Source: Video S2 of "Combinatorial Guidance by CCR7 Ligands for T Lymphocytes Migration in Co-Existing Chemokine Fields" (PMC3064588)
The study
The authors use a Y-shaped microfluidic channel to expose human T cells to gradients or uniform fields of two chemokines that share the receptor CCR7, singly or superimposed, and track how the cells move.

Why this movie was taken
It is the uniform-field condition for CCL21 alone, to be compared with a CCL21 gradient. Human peripheral blood T cells, activated with anti-CD3/CD28 and expanded in IL-2, sit on a fibronectin-coated channel floor at 37°C in 100 nM CCL21 (orange bar at right: uniform). Medium flows from right to left (blue arrow). Single panel, greyscale time-lapse microscopy without a fluorescent marker of the cells; recording was at 6 frames/min, and the printed clock runs from 0 to 37 min. Scale bar 100 µm. The end of the file shows drawn tracks of selected cells without the image: red for cells moving upward, green for cells moving downward, as labelled.

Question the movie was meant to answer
How do T cells move in a uniform CCL21 field, and do their paths have any preferred direction?

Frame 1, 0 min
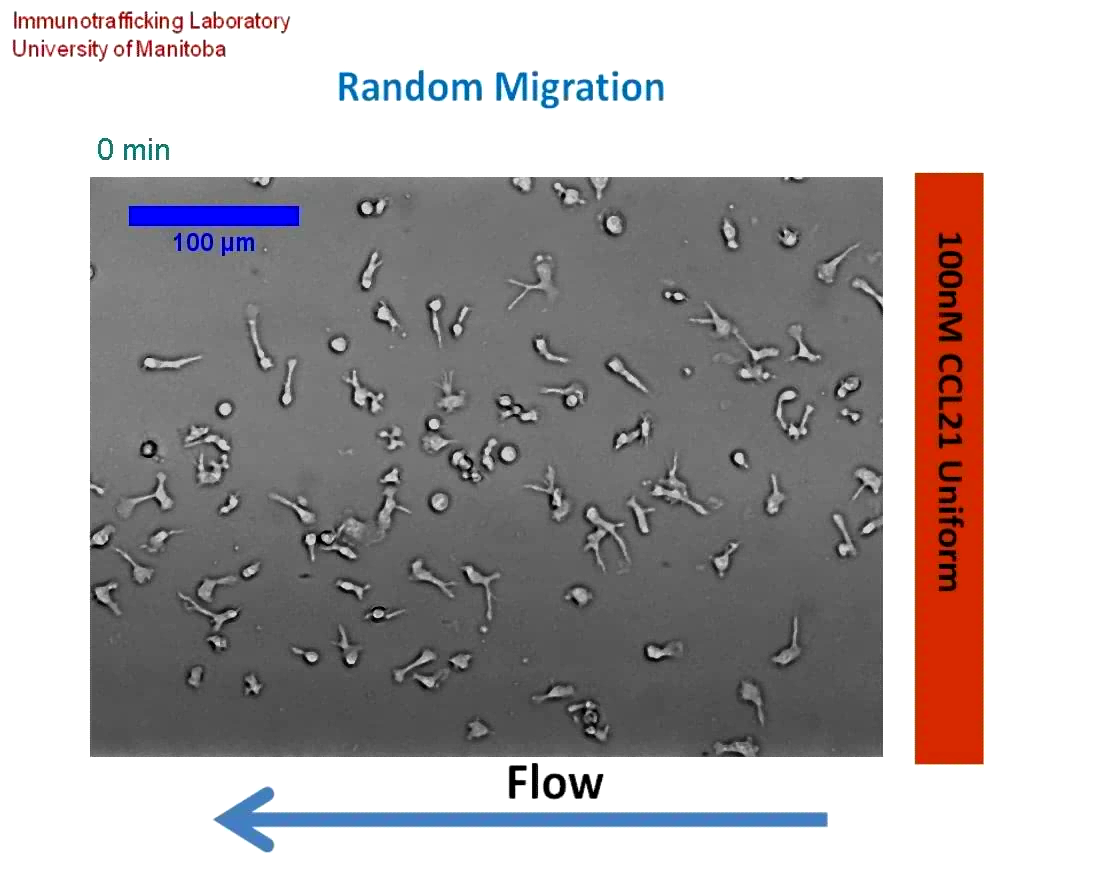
These activated human T cells carry CCR7, the receptor through which CCL21 guides T cells into and within lymph nodes. In leukocytes generally, CCR7 signals through Gi to drive Rac-dependent actin assembly at a leading lamella, while RhoA and myosin II contract the rear into a uropod; integrins such as α4β1 and α5β1 grip the fibronectin. A gradient can bias where the front forms. Here CCL21 is 100 nM everywhere, so receptor occupancy should offer no directional cue, and the experiment asks whether cells still crawl and whether their paths favour any direction. Flow is the one remaining asymmetry, since shear could push or orient cells leftward.

Most cells are already adherent and polarized at clock zero: many have a broad body or lamella at one end and a thin process at the other, stretching roughly 30 µm or more, and several extend two or three branches, as if competing protrusions have not been resolved. A minority remain round, about 10 µm across, probably unpolarized or weakly attached. Long axes point in many directions, with no evident alignment to the flow. So the cells break symmetry without a gradient imposed by design, though a still cannot show which are moving, or whether CCL21, prior activation or fibronectin triggered the polarity.

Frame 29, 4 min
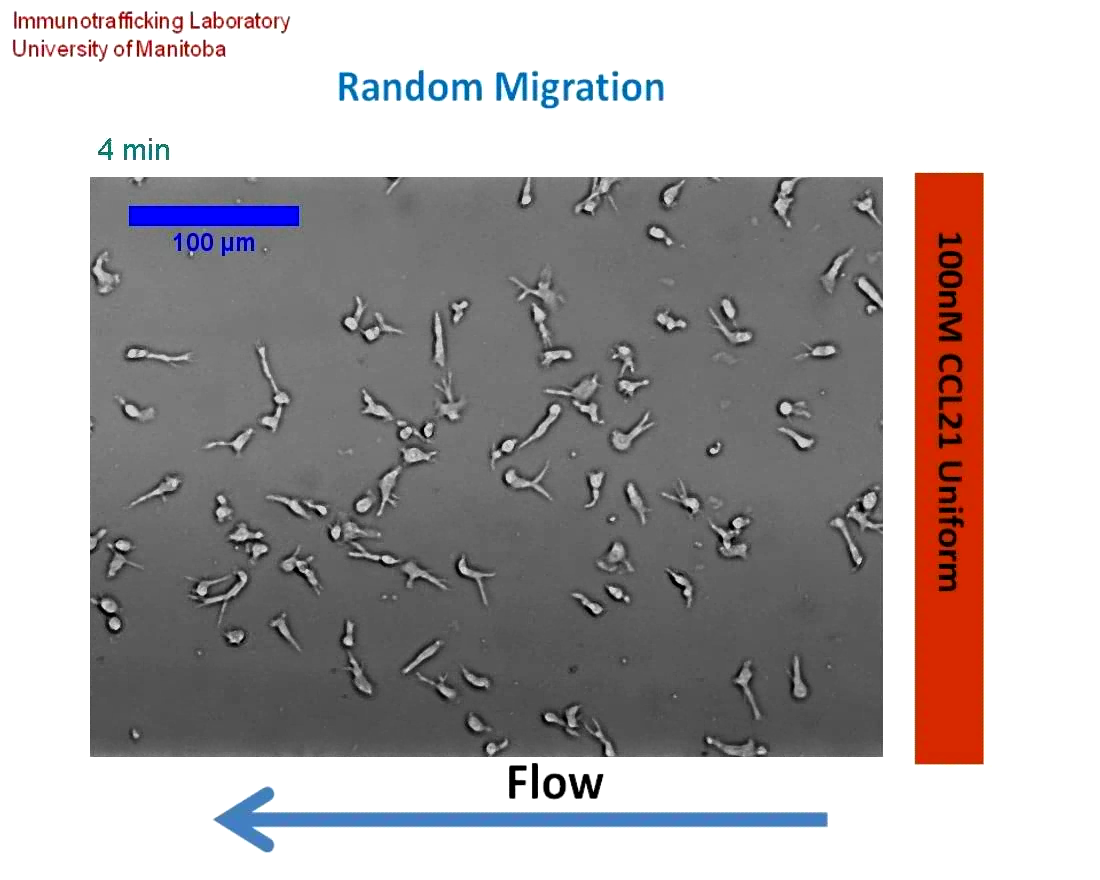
The T cells are crawling, so a uniform CCL21 field permits motility without any gradient. One trails a long process at first and covers about 45 µm obliquely downstream in four minutes, roughly 10 µm/min; its neighbour moves about 30 µm perpendicular to flow. Against the flow, a cell that began round near the centre spreads a thin lamella within about two minutes, narrows to a single axis and ends about 25 µm upstream. Because these paths diverge while other cells barely shift, passive drift in the flow cannot explain them all, though a bias from shear remains possible; three paths cannot settle direction.

Speed differs greatly between cells. A fan-shaped cell with several processes and a T-shaped cell stay nearly in place, and a branched cell rearranges its arms without travelling far, probably because rival Rac-driven fronts or unreleased rear adhesions hold them.

Round cells are fewer. The one that polarized and crawled shows that some were in transition between states; others may have been carried off by flow.

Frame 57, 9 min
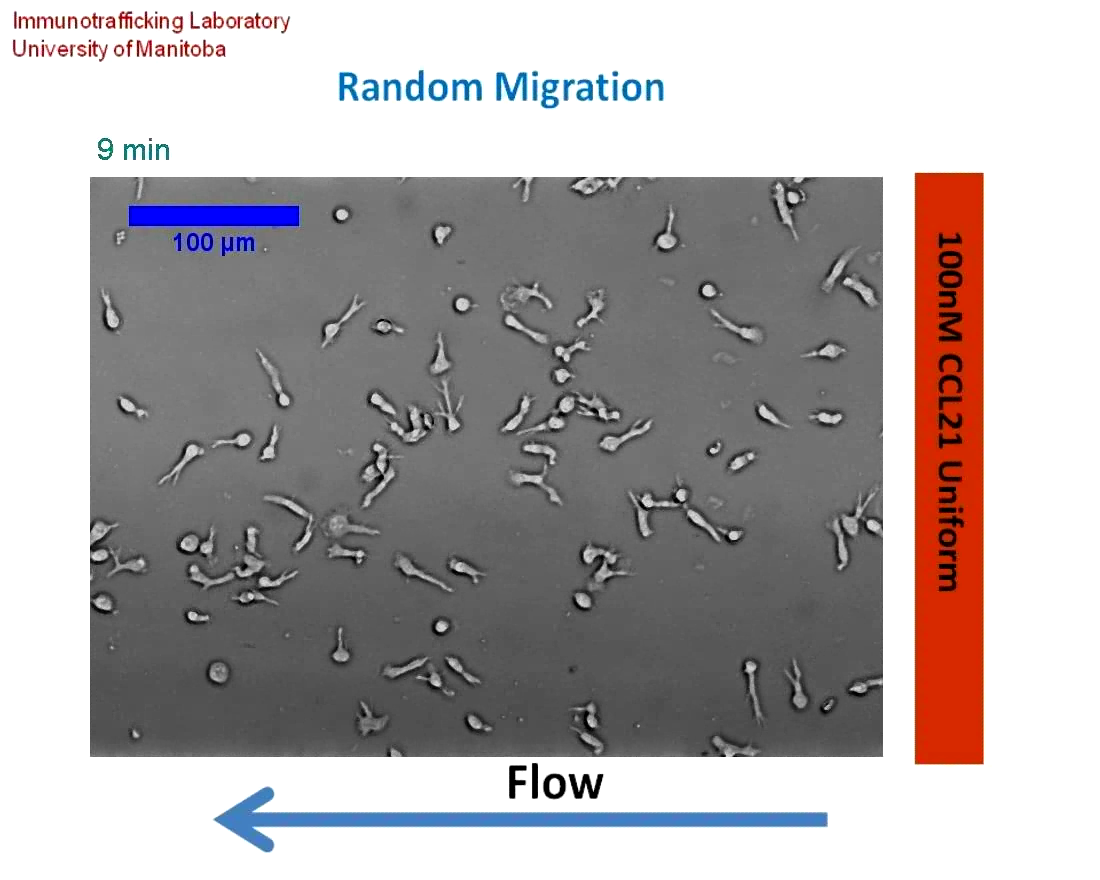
The T cells keep migrating under uniform CCL21, still without one common heading, though most of the longer runs now go downstream. One polarized cell covers about 50 µm downstream, and two others crawl 30 to 35 µm straight or obliquely downstream. Conversely, one crawls about 20 µm obliquely upstream, body first with a forked process trailing, and another covers about 25 µm across the channel before stalling with several short protrusions. Movement against the flow means its own traction, not drag, drives that cell; the downstream runs could be helped by shear or be chance.

Polarity is being remodelled as well. The Y-shaped cell withdraws its arms into a compact, mostly single-axis body, as if one front outcompeted the others; Rac feedback and myosin-driven retraction could do this. Nearby, a cell already flat on the fibronectin stays a broad disc with one process and barely travels, so spreading alone does not produce migration.

Round cells are more numerous again, by two routes. A polarized cell, after contact with the 50 µm runner, shortens and rounds up close by, so a front can collapse. Another round cell appears to drift in, shifting about 50 µm downstream within ten seconds, far faster than any crawler, then stops and holds, probably arrested by integrin grip. Such drift could add a false downstream bias.

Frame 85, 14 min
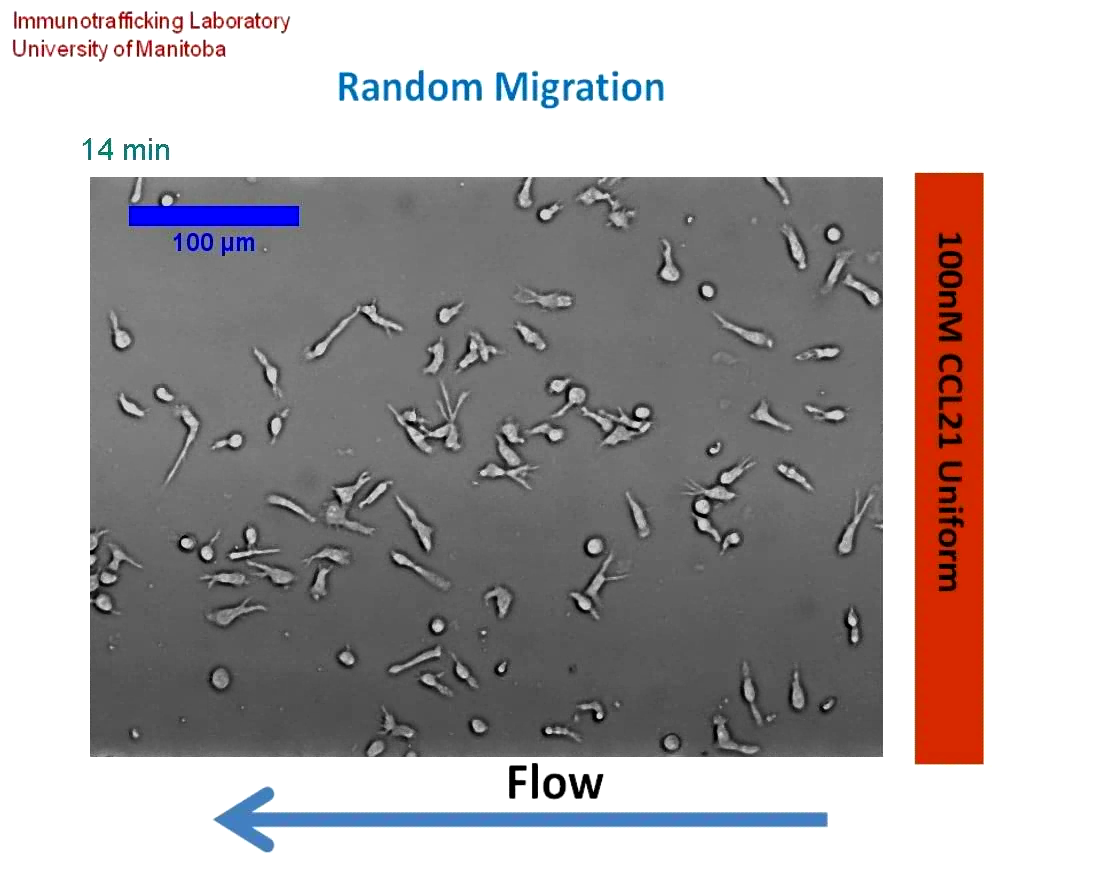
The T cells keep turning over their polarity, and those that crawl still take separate paths. Two runs follow the flow: one cell covers about 55 µm straight downstream in five minutes (roughly 11 µm/min), and another nearly 40 µm obliquely downstream in three. Others do not: one leaves a central cluster and travels nearly 60 µm, mostly across the channel; another leaves its neighbours for the opposite side at about 6 µm/min, and a third covers some 25 µm in a similar direction while curling into a C shape. These three each gain 10 to 20 µm against the flow, so shear does not simply drag every cell, and the five headings together favour no direction.

Fronts form without a gradient. A round cell holds its place in the flow for about three minutes, then elongates, so not every round cell is weakly attached. The fan-shaped cell appears to swap a downstream lamella for an upstream one before narrowing to a single axis with little net travel, probably because Rac-driven protrusion shifted sides and contraction then withdrew the rest. The disc-shaped cell remains spread and anchored.

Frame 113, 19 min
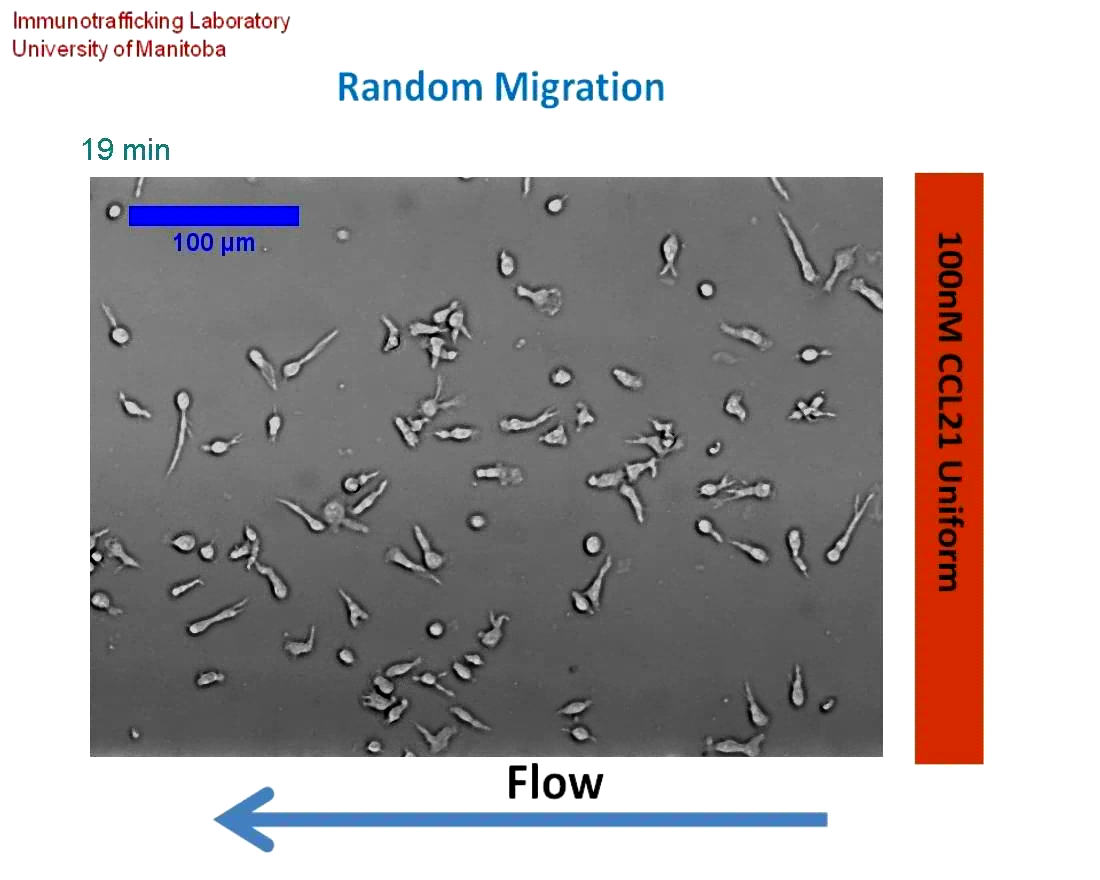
The T cells alternate pauses with runs, and the longest runs point in opposite directions under uniform CCL21. One near the centre barely shifts for about two minutes, curls, then travels roughly 55 µm obliquely upstream in the next three (about 18 µm/min). Another leaves its neighbour and covers 45 to 50 µm almost directly against the flow. Conversely, two cells near the upstream end each cover about 55 µm obliquely downstream in five minutes, one of them body first with a process trailing, and a third covers about 35 µm obliquely downstream; the C-shaped cell uncurls while continuing across the channel. Downstream headings outnumber upstream ones about two to one among the clear movers, which shear or chance could produce. Switching between pause and run without a gradient probably reflects when a Rac-driven front becomes dominant and rear adhesions release.

A single axis does not guarantee movement: one slender, unbranched cell stays nearly in place throughout, perhaps because its integrin grip outlasts contraction.

Several round cells resist the flow for most of the interval, and one elongates near the end, so roundness does not by itself mean weak attachment. Another round cell appears abruptly and slides about 50 µm downstream in under a minute, probably delivered and carried by flow.

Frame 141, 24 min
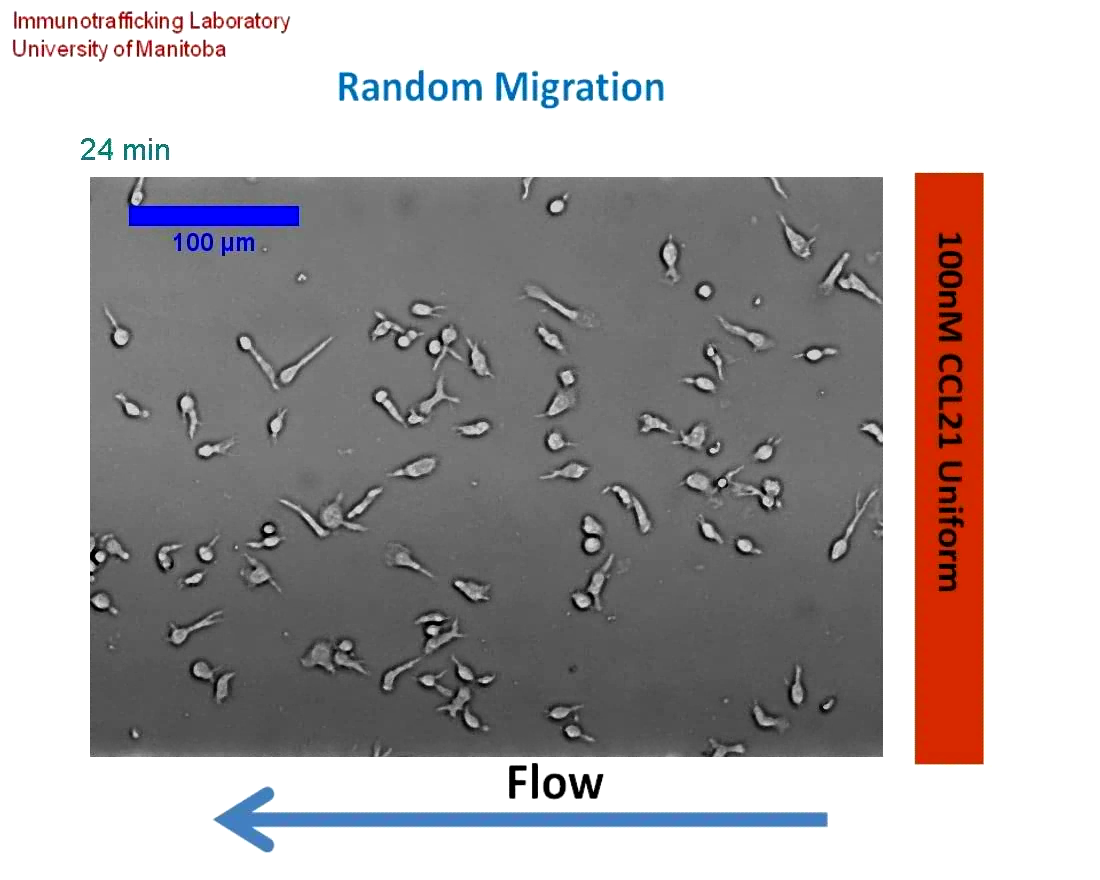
The T cells still migrate without a shared heading, though several strong runs now go against the flow. One beside a nearly stationary round cell travels about 45 µm almost directly upstream in five minutes; another leaves a cluster of three and covers roughly 50 µm upstream, slowing as it meets other cells. Conversely, one covers about 50 µm obliquely downstream in the same time, and a branched cell crawls about 30 µm downstream until it reaches a round cell that has kept its place. In other work T cells crawl upstream under shear on the LFA-1 ligand ICAM-1 but downstream on the α4β1 ligand VCAM-1 (PMC6527389). Fibronectin is also gripped by α4β1, so it need not produce an upstream bias, and these selected runs cannot show one; that needs population tracks.

Front and rear are only loosely coupled. One cell shortens its long process from about 45 to 25 µm while its body hardly moves, probably through myosin II contraction and adhesion release without an effective front.

One isolated round cell vanishes within a minute, probably swept away, while others hold.

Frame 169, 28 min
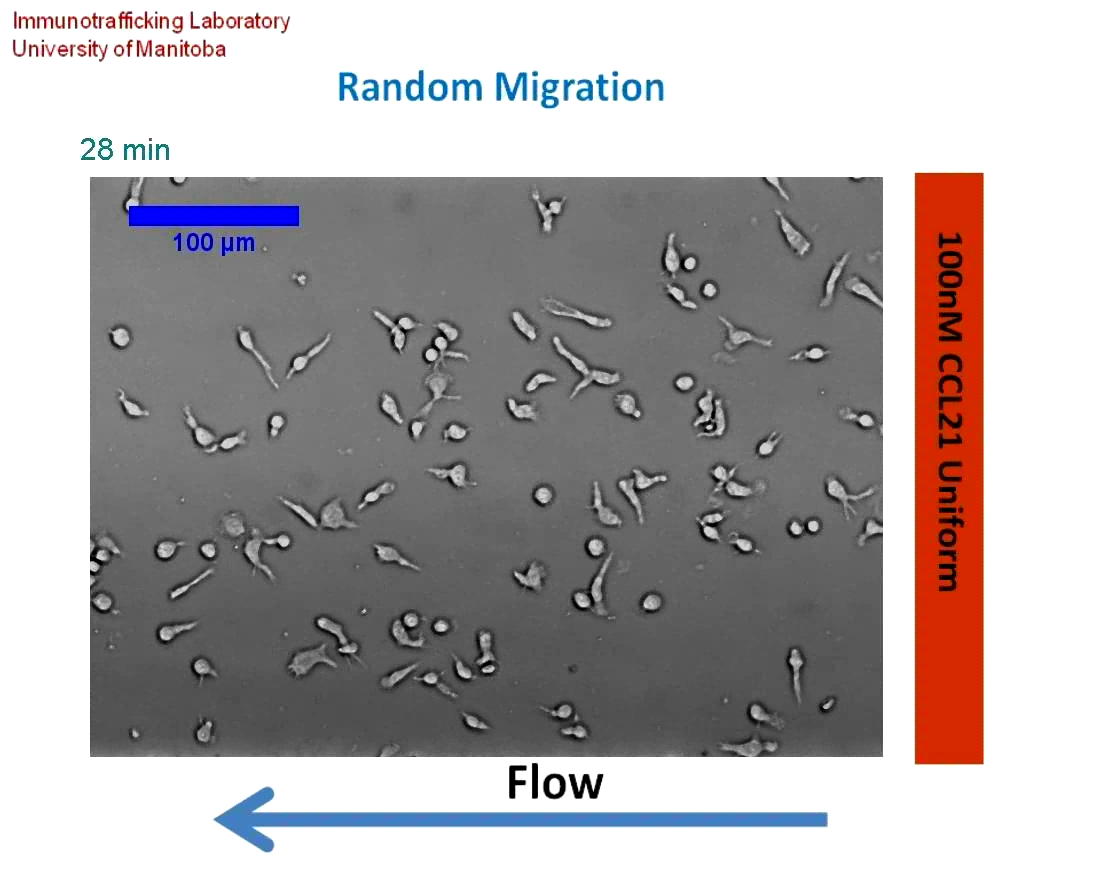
The T cells again show that polarity under uniform CCL21 is reversible: some lose their front and round up, and one reverses its axis. A cell leaves its round neighbour, runs roughly 45 µm obliquely upstream in about two and a half minutes, then shortens, becomes round and barely advances. Elsewhere, cells with a single process retract it and round almost in place. Cortical contraction outlasting Rac-driven protrusion could do this; CCR7 desensitization is possible but untested, and in other work CCL21 causes little CCR7 phosphorylation or internalization in T cells compared with CCL19 (PMC13590099). So part of the recurring round population comes from crawling cells, while others, appearing abruptly, were probably delivered by flow.

An isolated cell near the upstream end instead turns its polarity around within about three and a half minutes. Its process shortens, the body stretches the same way and settles about 20 µm further along, and a new process trails on the opposite side. Probably a front re-formed at the old rear.

Among cells still crawling, several near the centre gain upstream ground: one moves about 35 µm almost against the flow, another nearly 40 µm obliquely upstream. One near the upstream end instead covers about 40 µm obliquely downstream, mostly late. This local preponderance could reflect shear sensing or chance; uniform CCL21 alone does not predict it.

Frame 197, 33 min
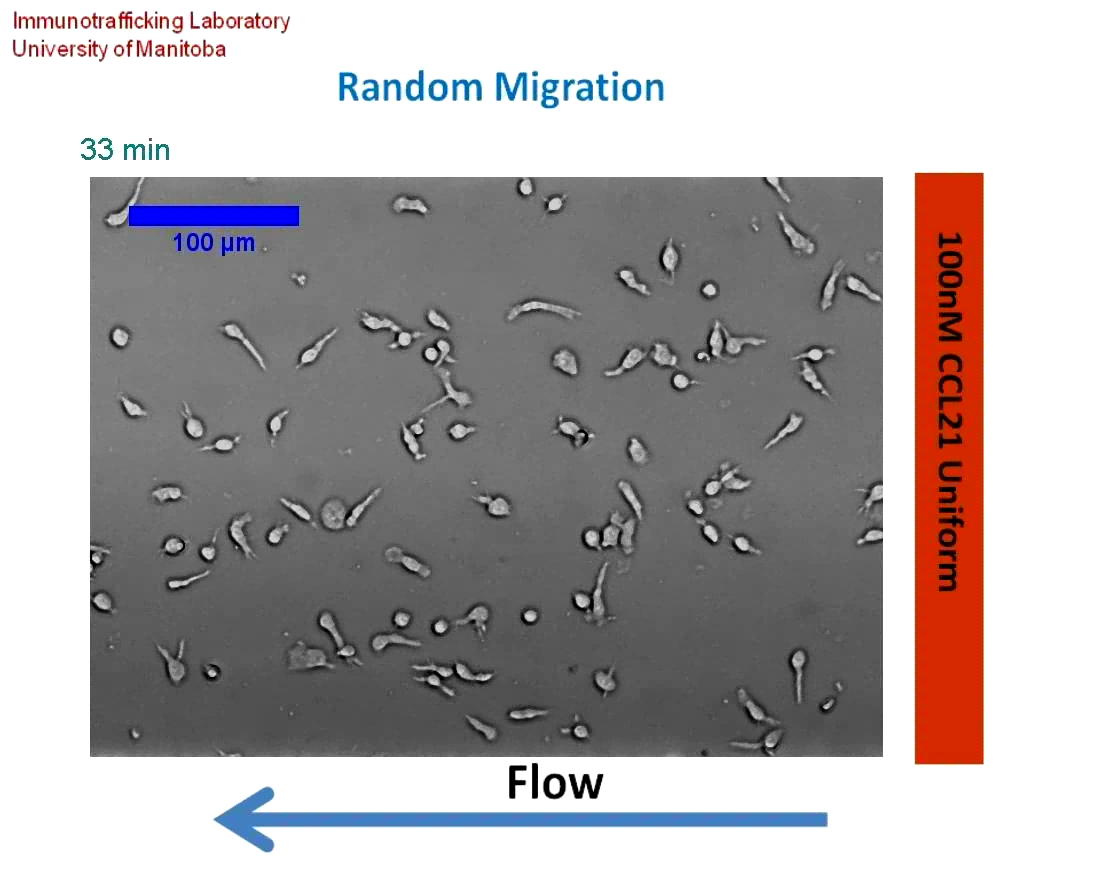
The T cells still take divergent paths under uniform CCL21, and the local upstream preponderance noted earlier does not hold. The longest run now goes obliquely downstream: one polarized cell covers roughly 95 µm in five minutes (about 19 µm/min), a steady elongated crawl. Conversely, a cell with several protrusions gains about 30 µm upstream before it contacts a round cell. Three cells separate from a crowded group: one crosses the channel by about 35 µm, one heads obliquely downstream, and one stays close before edging upstream. Such mixed headings fit internally chosen Rac-driven fronts, though population tracks must decide.

Rounding is not terminal for motility. The cell that rounded up after its upstream run elongates again within a minute and crawls about 55 µm on a new heading, mostly across the flow and partly downstream, then slows and becomes more compact. So one cell passes through run, collapse and a second run without any imposed gradient. Another round cell instead shifts about 20 µm downstream within about a minute, probably as loosely attached drift, reaches a polarized cell and is no longer distinguishable. Elsewhere, the long-anchored flat cell draws in its last processes and becomes a plain disc without travelling.

